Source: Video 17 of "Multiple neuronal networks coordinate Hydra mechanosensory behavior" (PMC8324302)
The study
The authors press on Hydra vulgaris held in a microfluidic chamber, image calcium in neurons or epitheliomuscular cells, and cut away body regions to test their part in spontaneous contractions and the response to touch.

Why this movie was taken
It is the stimulated 'body column' case, an animal with both the oral end (hypostome, tentacles) and the aboral end (peduncle, basal disk) cut off, usually imaged 6–12 h later. Endodermal epitheliomuscular cells express the calcium sensor GCaMP7b (green, brighter when calcium rises). Widefield imaging, chamber about 110 µm tall. Dashed white circle: valve (400 µm diameter) that presses on the animal when inflated, at 22 psi. Dashed blue square: whole-frame region averaged for the blue trace at the bottom. Grey trace: stimulus protocol, vertical lines are valve 'on' times (1 s on, 30 s off, from about 20 to 80 min). Both traces are drawn in full; a vertical bar moves along them. Full protocol 100 min, playback about 100×; no scale bar or printed clock.

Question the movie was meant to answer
What calcium activity and contractions occur in an isolated body column before, during and after repeated mechanical stimulation?

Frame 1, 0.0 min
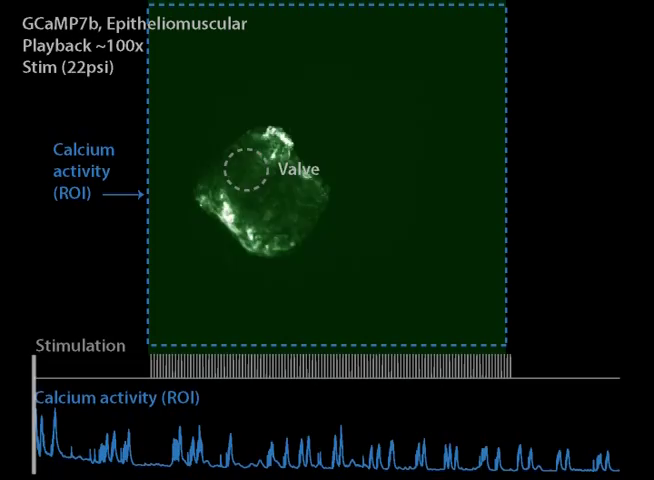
The body column of Hydra is a tube of two epithelial layers that also serve as its muscle. Ectodermal cells carry lengthwise contractile fibres and endodermal cells carry circular ones, with a diffuse nerve net running among them. In intact Hydra, contraction-burst neurons fire and calcium rises across both layers, shortening the animal. Neurons are densest in the hypostome and peduncle, and both have been cut away here. The experiment therefore asks whether the remaining net and muscle can still start contractions and respond to touch. GCaMP7b reports only the endodermal muscle, not the neurons.

No press has been delivered yet, so any activity now is spontaneous or a lingering effect of cutting and loading. The piece is compact, roughly 1.2 mm across judged against the 400 µm valve, which lies over a dim part of the tissue. The endoderm glows strongly along one margin and at the opposite corner, while the middle stays faint. This is not the even brightening expected of a column-wide event. The bright patches may be locally active cells, thick or folded tissue, healing cut ends or uneven expression, and one frame cannot separate these. Which end was oral is also unclear.

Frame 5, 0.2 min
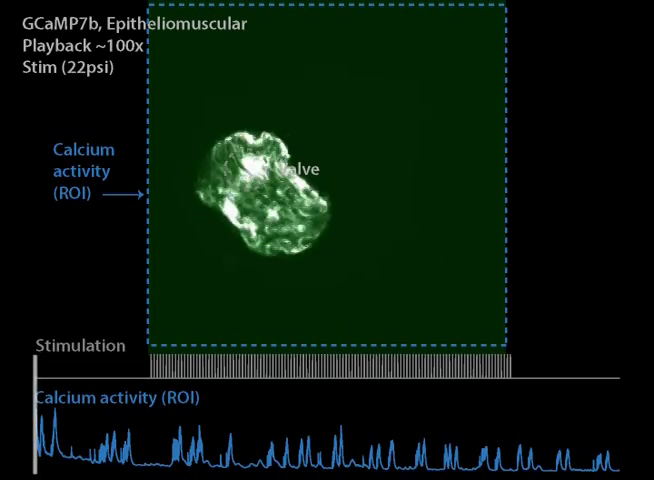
The isolated column has fired a tissue-wide calcium event within about 13 s, some 20 min before the first press. Endodermal muscle that was faint through the middle and under the valve now glows almost everywhere, so those cells do carry the sensor and were mostly at low calcium. This weakens uneven expression as the reason for the dim centre. The lower-left margin stays among the brightest areas, which fits thicker or folded tissue there.

The body wall changes shape with the calcium rise: the piece lengthens along one diagonal from about 1.14 to 1.35 mm and narrows across it from about 1.15 to 1.05 mm, while the upper margin notches and the surface is thrown into ridges. Narrowing with lengthening is what circular endodermal fibres would produce if that diagonal is the body axis, though the orientation is not known and ectodermal activity is unseen. Bunching probably adds some brightness.

Neither hypostome nor peduncle is needed for this event. Remaining neurons are the likelier trigger, because in other work nerve-free Hydra lose spontaneous contraction bursts but still contract when pinched, and the gap-junction blocker heptanol abolishes that pinch response (PMC3882753). GCaMP7b in muscle cannot show the trigger, and the starting point falls between frames. Recent handling or the onset of excitation light, to which Hydra is sensitive, could also have provoked it.

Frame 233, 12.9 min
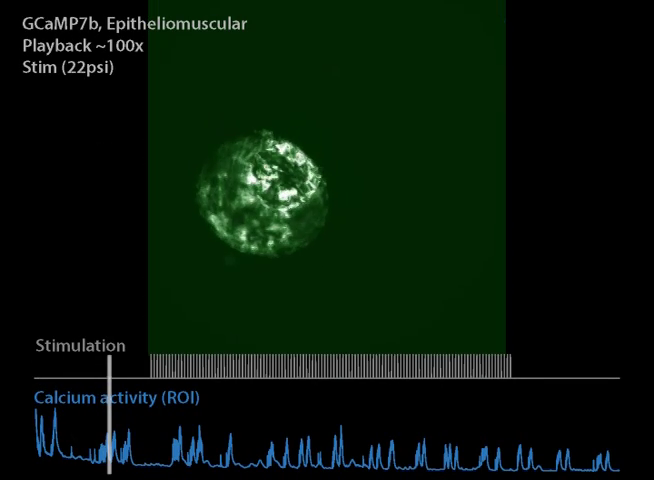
The isolated column fires repeatedly without either end and without touch, and each strong event reshapes it. After the first event the piece shortens back toward round within a minute; a second tissue-wide rise at 1.8 min draws it out again, and by about 2 to 3 min it is nearly circular. Column-wide calcium surges then follow at about 8.2, 9.1 and 10.2 min, each mostly gone within about 15 s, with another near 12.4 min. Between them the endoderm is not silent: moderate patchy calcium persists from 5 to 8 min, and the first clear dip comes near 11.6 min.

Shape follows the calcium. The piece is round or nearly so at low activity and becomes oval as it fires, with a lobe pushed out at the lower right and at the opposite corner. Rounding is therefore probably relaxation, or recoil of the fluid-filled tube, and the oval is the contracted state. The bright strip along the lower-left flank breaks into patches as the folds smooth out, supporting bunched tissue as part of that glow. The persistent ring on one side may be a closed cut end or a fold over the gut cavity.

The plotted trace is flat or low when the tissue surges at 8.2 and 9.1 min, so it is not a reliable record of this tissue and the frames are the better evidence.

With no press yet, and surges continuing 10 min in, handling or light onset is less likely as the only cause.

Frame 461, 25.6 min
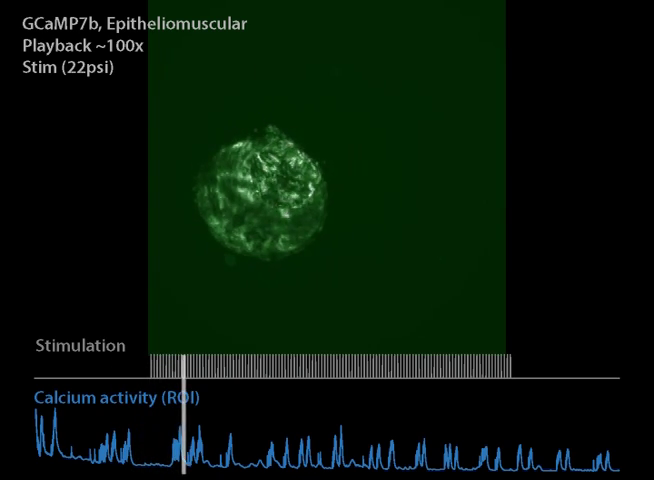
The column's firing continues across the start of pressing without a clear change. Column-wide surges come at 14.9, 16.4 and 18.9 min, before any press, and the next at 23.1 min, about 3 min and six presses into stimulation. The first presses therefore do not each evoke a visible event, and by 25.6 min roughly ten have produced one full surge plus weaker, partial rises such as that near 23.8 min. The gaps between surges were already lengthening before the valve was used, so the next one may well be spontaneous, although a press could have set its moment. Intact Hydra usually contract to a strong touch; losing the neuron-rich ends may weaken that link while the tissue can still fire.

The endoderm is dimmer at 25.6 min, with local groups still active. At 14.9, 18.9 and 23.1 min the body becomes oval as calcium surges, with a lobe pushed out toward the lower right, and it rounds again as calcium falls. This supports contraction during firing and relaxation between events. The piece also covers slightly more area than at the start, perhaps because the tube is taking up water. The small tuft at the upper margin projects further, perhaps from a healing cut end or shed cells.

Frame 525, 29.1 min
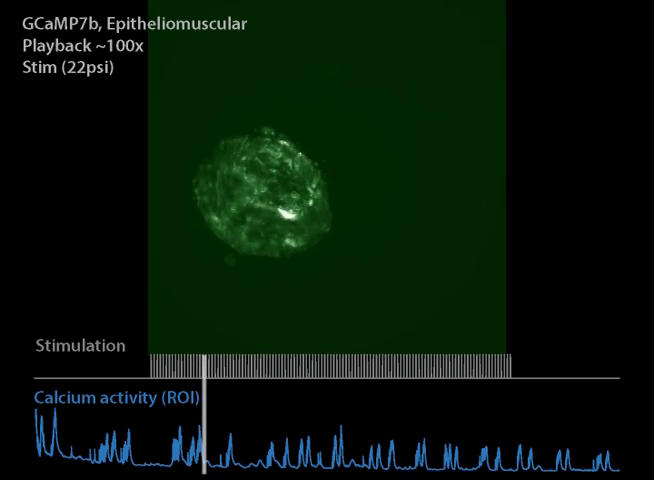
The column's endoderm goes through a weak phase: about seven presses fall between 25.6 and 29.1 min and none is followed by a strong column-wide surge in the sampled moments. Calcium drops near 26.2 min to its lowest level so far, recovers modestly across the piece near 26.9 min and falls back. This argues against one-to-one triggering, although weak or very brief responses could be missed.

Small groups of endodermal cells meanwhile brighten on their own. Patches along the lower-left flank are bright from about 27.3 to 28.5 min, then fade, while a spot beside the dark, hole-like region that was modest earlier becomes intense. Around 28.9 min a moderate rise is shared by much of the piece, and by 29.1 min it has mostly gone except for that spot. These are probably local calcium rises that recruit few neighbours, though a fold could add brightness.

The body wall is round until 28.5 min. Its lower-right lobe then pushes out during the moderate rise, so even a partial calcium rise seems to be accompanied by contraction.

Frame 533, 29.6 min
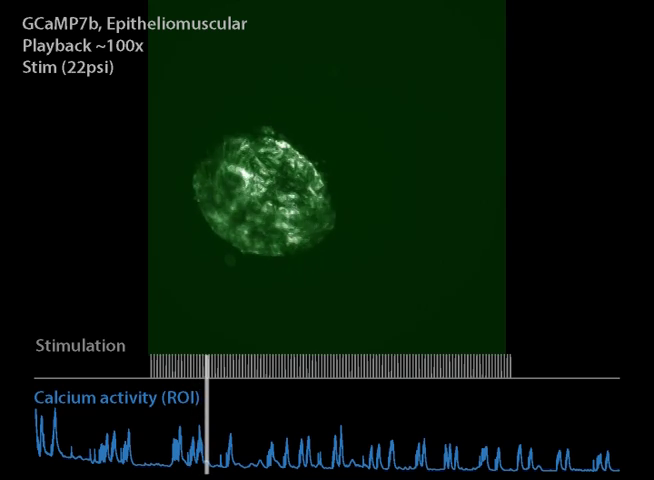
The column's endodermal muscle fires a column-wide event, the first strong one since 23.1 min. At 29.3 min calcium rises across most of the tissue, strongest around the left-hand ring, along the rim of the dark, hole-like region and around the spot that was already intense at 29.1 min, then partly decays by 29.6 min. That spot precedes the wider event, although the sampling cannot show whether it started it.

Recovery is uneven. The lower-right lobe dims sooner, while cells beside the ring and along the upper-right margin stay bright, perhaps through slower calcium clearance or tissue folding. The lobe had begun to push out at 29.1 min and extends further with the surge, so the piece is about 1.38 mm along that diagonal against about 1.21 mm at 28.7 min. The wall stays in this drawn-out shape at 29.6 min although calcium has fallen. This is a modest contraction of the whole piece rather than a change at one edge.

Roughly one press falls in this interval, so it could have helped evoke the event, but the timing cannot separate that from spontaneous firing.

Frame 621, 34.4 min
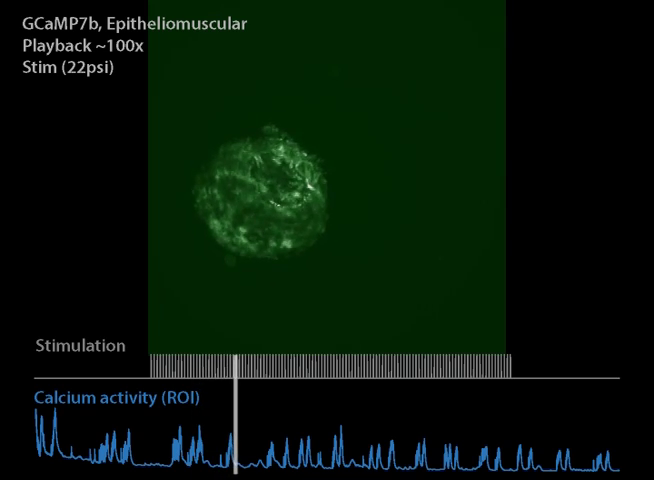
The body column spends this interval without a column-wide surge, although about nine presses fall in it. After 29.6 min the endoderm dims overall, yet groups of muscle cells flare separately: near the lower margin and along the lower-left flank at 30.4 to 30.7 min, beside the ring at 32.4 to 32.9 min, then near the upper centre and the lower margin at 33.3 min. Each has mostly faded within about a minute and the rest of the tissue stays dim. These are probably local calcium rises in a few muscle cells that failed to recruit their neighbours. Nine presses without a broad event again argue against one-to-one coupling.

The lower-right lobe draws in after the surge at 29.3 min and shifts only slightly afterwards, which fits relaxation and perhaps weak local contraction.

A beaded arc now edges a dark patch in the centre. It lies to one side of the valve, so it is unlikely to be the valve's outline; a fold of the wall or the lip of an opening fits better.

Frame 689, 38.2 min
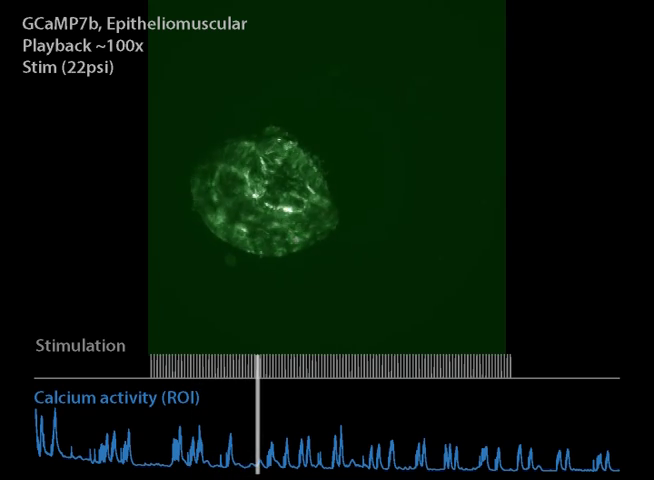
The body column breaks its quiet spell: calcium surges across the piece at 34.7 min and is gone within about 15 s, then a smaller broad rise appears at 37.8 min. The surge is strongest at the upper left and the lower margin, with the beaded arc only weakly lit. About seven presses fall here for these two events, so pressing is again not one-to-one, though either event could follow a press.

Between them small groups of muscle cells stay active: beside and below the beaded arc at 35.7 min, at the lower-right margin at 36.9 min, then along the arc and beside the left-hand ring at 38.2 min. Each weakens within a minute or so without recruiting the whole piece, although sites on the arc recur. This fits local muscle activity below whatever level produces a column-wide event, though folding can add brightness.

The wall becomes an oval with a pointed lower-right lobe, most clearly from the rise at 37.8 min onward, so contraction is the likelier cause of the point than loosening. The beaded arc flattens into a narrow loop as the tissue reshapes, as expected of a fold or the lip of an opening.

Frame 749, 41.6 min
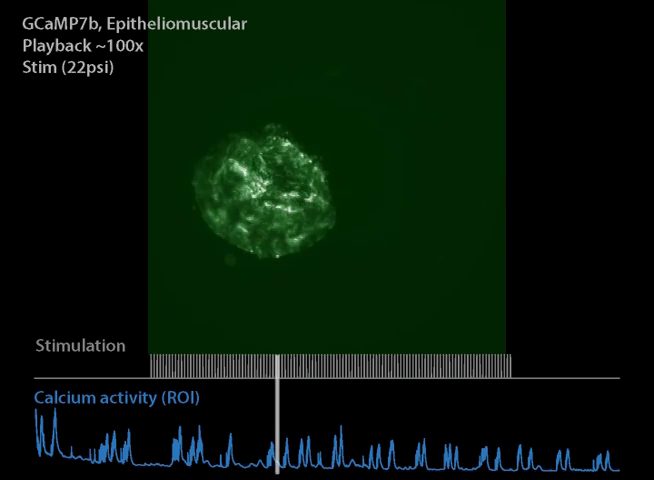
The isolated column fires twice about 3 min apart, at 38.4 and 41.3 min, and by 41.6 min is already recovering from the second. In the first event calcium rises around the left-hand ring, along the arc and in the lower-right lobe, then falls within about 15 s. Muscle cells then dim across most of the piece, lowest around 40.0 to 40.4 min. Calcium starts to rise above the arc by 40.9 min, is broad by 41.1 min and peaks at 41.3 min. At 41.6 min it remains high around the ring, in a patch of cell-sized grains beside it and along the lower flank.

Roughly seven presses accompany these two surges. A surge for every press is excluded, but a press could still have set either moment.

Cells on the arc dim at 39.3 min and are intense again by 39.9 min without a wider event, so this site is repeatedly active or folded. As calcium rises at 41 min the arc collapses into two near-parallel bands and the lower-right lobe pushes out slightly, probably fold lips drawn together by a weak contraction.

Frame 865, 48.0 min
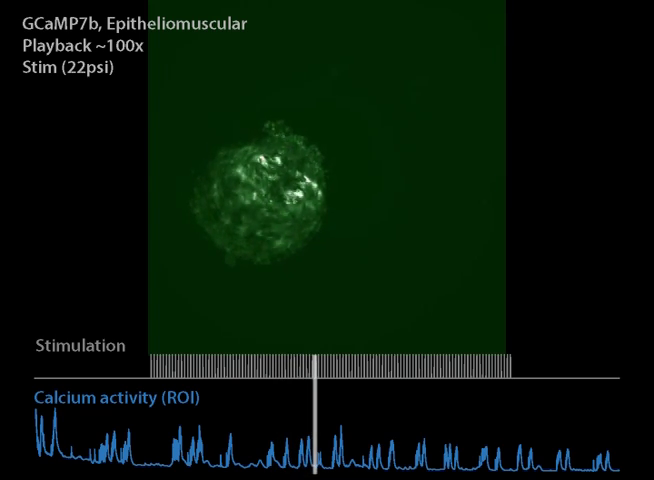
The column's endoderm goes through its longest decline so far and then begins to fire again, mainly in one region. The surge at 41.3 min decays by 43.7 min, while muscle cells near the lower margin stay bright until about 44.8 min, so local activity can outlast a minute. By 46.9 min nearly all the tissue is dim. At 48.0 min calcium is intense in clusters beside the former arc and near the upper margin, with only a weak rise below, suggesting incomplete or just-beginning recruitment.

About twelve presses fall in these six minutes without a single column-wide surge in the sampled moments, the clearest case so far that a press does not reliably evoke one.

The paired bands reopen into an arc by 42.6 min, then almost vanish as calcium falls; calcium therefore probably supplies much of their brightness. The lower-right lobe draws in and the piece becomes rounder as calcium declines, which fits relaxation after contraction. The tuft stays dim beside active endoderm, perhaps as shed or poorly coupled cells.

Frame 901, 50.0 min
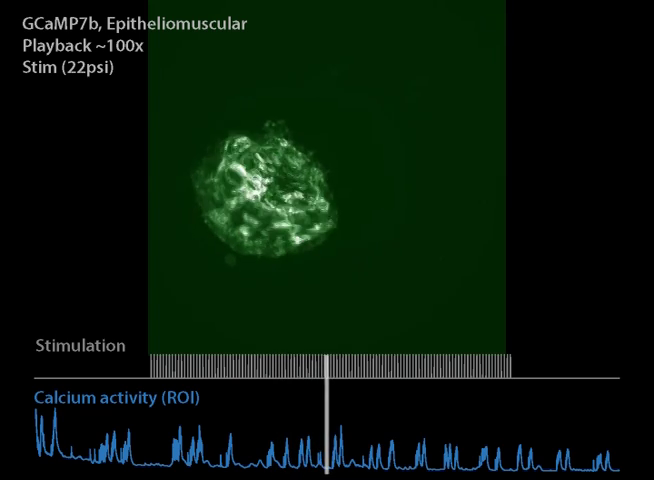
The column's endoderm goes from local firing to two column-wide calcium events about 1.3 min apart, at 48.4 and 49.8 min, the strongest since the surges before pressing. Within 25 s of the patchy activity at 48.0 min, muscle cells brighten across the piece and mean tissue signal roughly triples. Calcium then decays, quickly at first, but is still above its 48.0 min level when the second event appears; by 50.0 min it is falling again. Both events are strongest in the same left-hand bands and lower-right lobe rather than at the earlier patches, so those patches need not be the trigger. The left-hand region was also among the strongest in the surges before 20 min, so pressing did not create this pattern; folds, expression or preferred recruitment could.

About four presses accompany two events, so pressing is not simply one-to-one.

As calcium first rises, the round piece becomes angular and ridged: its lower-right lobe pushes out by about 0.1 mm, lengthening the piece along that diagonal from about 1.19 to 1.37 mm. Contracting fibres are probably squeezing tissue or gut fluid toward the lobe. The shape holds between the two events, so here relaxation lags behind calcium.

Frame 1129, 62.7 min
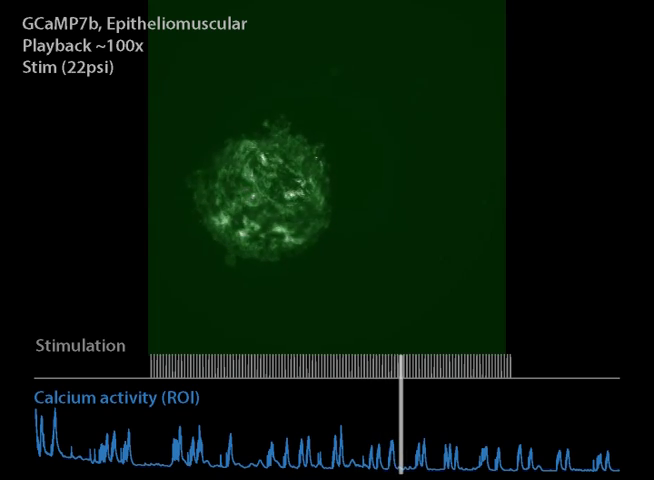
The isolated column's endoderm runs down from its paired events, makes several smaller rises, falls quiet and fires again before this moment. After the pair, calcium makes a slow, broad second rise near 51 min, stays patchy along the lower-left flank at 52.1 min and is mostly low by 54.2 min. Modest rises follow at 54.7 and 56.0 min, the latter brightest right of centre, with a weaker one near 58 min, and the tissue is dim from 58.4 to 60.6 min. At 60.9 to 61.2 min calcium surges, first at the upper left and in a belt across the right half, then around the left-hand ring. A second rise at 62.2 min favours the lower flank as well, and 62.7 min catches it fading.

About 25 presses accompany one clear surge and a few partial rises, strongly against one-to-one coupling, though brief responses could fall between samples.

The left-hand region takes part strongly at 61.1 min, as in the earlier pair, but the lower flank outlasts it at 62.7 min, so recruitment shares a core while its spread and clearance vary.

The lower-right lobe draws in between 54 and 57 min and the piece stays rounder through the dim period, which fits relaxation. By now the piece covers nearly a fifth more area than at the start, perhaps from osmotic inflation, which is known to swell closed Hydra tissue (PMC8664257).

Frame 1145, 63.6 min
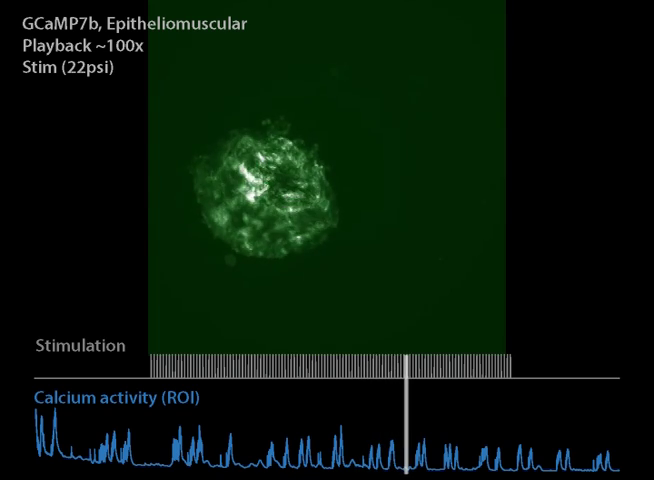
The isolated column's endoderm continues the run of activity that began near 61 min with two column-wide calcium events about 25 to 30 s apart. Calcium surges across the piece by 62.9 min, partly decays by 63.1 min, surges higher at 63.3 min and falls again by 63.6 min, with the left-hand bands slowest to clear. This spacing is close to the press interval, so one press per event is possible here. An internal burst could give the same spacing, and about 15 s sampling cannot settle it.

Both events favour the left-hand bands and lower-right lobe, as at 50.0 min, so full events share a pattern even when the lead-up rises differ. Folds, expression or preferred recruitment could set it.

With the first surge the round piece becomes angular and its lower-right lobe pushes out, lengthening the piece along that diagonal by about 10%, from 1.30 to 1.43 mm. That shape outlasts each calcium drop, supporting contraction with slower relaxation.

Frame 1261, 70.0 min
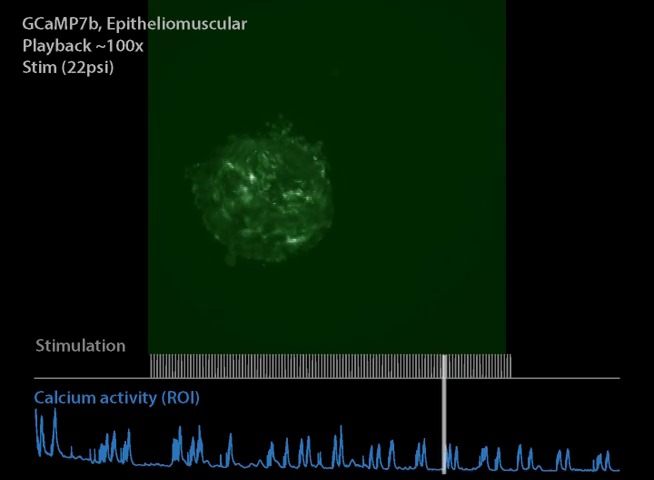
The column's endoderm runs down from the paired events over about five minutes, then begins reactivating locally. A moderate broad rise at 64.2 min is the last of the run. Cells on the lower-left flank flare at 64.2 to 64.7 min and weaken by 65.7 min, while most tissue is dim by 67.8 min and dimmest near 69.3 min. GCaMP sensors usually recover within seconds, so this long tail probably reflects sustained or repeated local calcium, with bunched tissue or events missed between samples also possible. From 69.6 to 70.0 min calcium rises beside the left-hand ring and right of centre, while a lower-margin group that had stayed visible brightens further.

About twelve presses produce no column-wide surge in the sampled moments, weakening the idea that the pair at 63 min was one press per event.

The left-hand bands open around the dark ring by 66.8 min. The lower-right lobe stays out for at least a minute after the pair and has drawn in by 68 to 69 min as the piece rounds, again fitting slow relaxation after contraction.

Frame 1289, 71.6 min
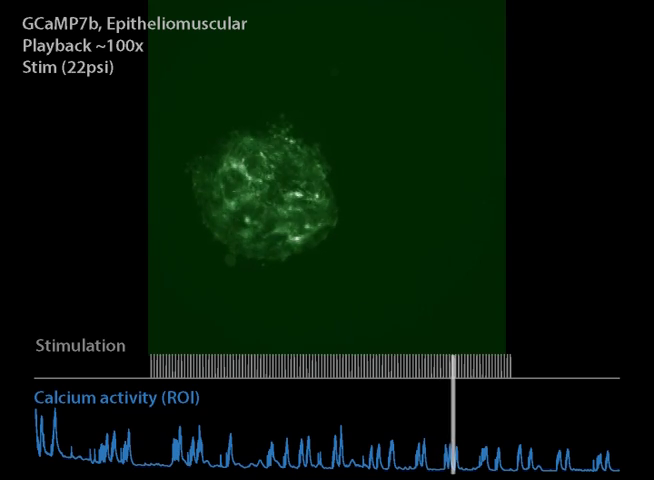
The column's endoderm turns the local activity at 70.0 min into two column-wide calcium events about 40 s apart. Muscle cells right of centre and around the left-hand ring brighten further by 70.3 min, before calcium surges across most of the piece at 70.5 min. These groups may have helped recruit the rest, though a common neural input could drive both. Calcium falls sharply by 70.8 min, surges more weakly at 71.1 min and is mostly down by 71.6 min. Such rapid decay supports fast clearance, so the earlier five-minute tail was probably continued local activity.

About three presses accompany two events, again close to the press interval, so evoked and internally timed bursts remain inseparable.

The left-hand bands and lower-right lobe again dominate, while the upper-right sector stays weaker. The piece becomes angular with each surge: its lobe pushes out by roughly 30 micrometres, draws back by 70.9 min, then pushes out again and is only partly retracted at 71.6 min. Here the wall follows each calcium event within tens of seconds, so relaxation is not always slow.

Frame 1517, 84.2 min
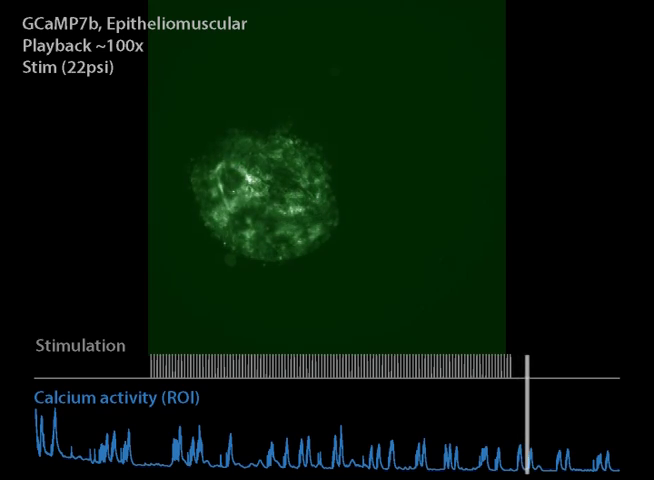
The isolated column passes through nearly ten minutes of low activity while pressing continues, and then fires around and after the last press. From 72 to 80 min calcium stays low, with only local rises near 74 and 75.6 min, although about sixteen presses fall here. This is the strongest sign that touch does not drive the firing one-to-one. Small groups flare by 80.0 min near the upper margin, at the right flank and at the lower margin, then grow into a broad event at 81.1 to 81.3 min, close to the last press (about 81.3 min), which a press may therefore have timed. Calcium dips, is intense along a curved strip on the left flank at 82.1 min, and rises again to a second broad event near 83.3 min, after pressing has ended. By 84.2 min it is declining but still raised, strongest around the dark, ring-edged region.

Continued stimulation is thus not needed for a broad event, though lingering effects of pressing remain possible. The strip may have helped recruit the rest. Remaining neurons or coupled muscle could provide the drive.

The piece is rounder while dim, then its lower-right lobe pushes out and its upper margin flattens and notches as calcium rises, consistent with contraction.

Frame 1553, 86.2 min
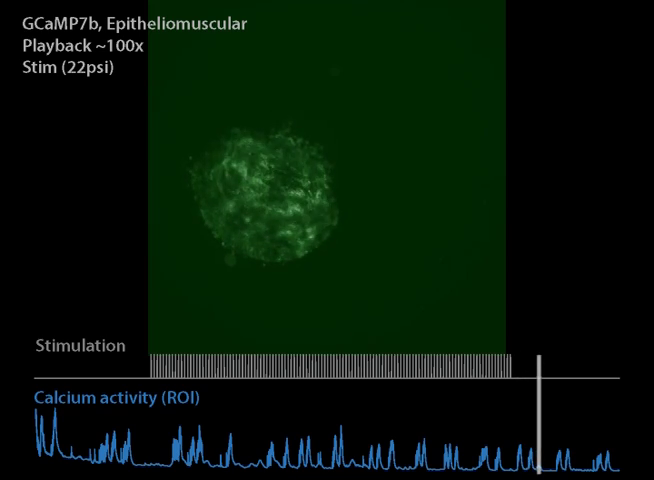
The column's endoderm runs down from the broad event near 83.3 min and then fires one more brief column-wide surge. Calcium around the dark, ring-edged region is already falling at 84.6 min and low by 85.2 min, so the ring almost disappears; calcium therefore supplied most of its brightness. As it fades, cells near the upper centre and on the right flank remain bright. At 86.0 min calcium jumps across much of the piece, strongest at the upper left and in the lower-right lobe, and by 86.2 min only a modest glow beside the former ring and in the lower right is left of it.

All of this follows the last press by 3 to 5 min, so neither local flares nor a fast column-wide surge needs ongoing touch. Because nerve-free Hydra lose spontaneous contraction bursts (PMC3882753), neurons still in the column probably start such events, but GCaMP7b in muscle cannot show it.

The flattened, notched outline changes little as calcium falls, and the lobe moves only slightly with the brief surge, so one short calcium pulse produces little shape change here.

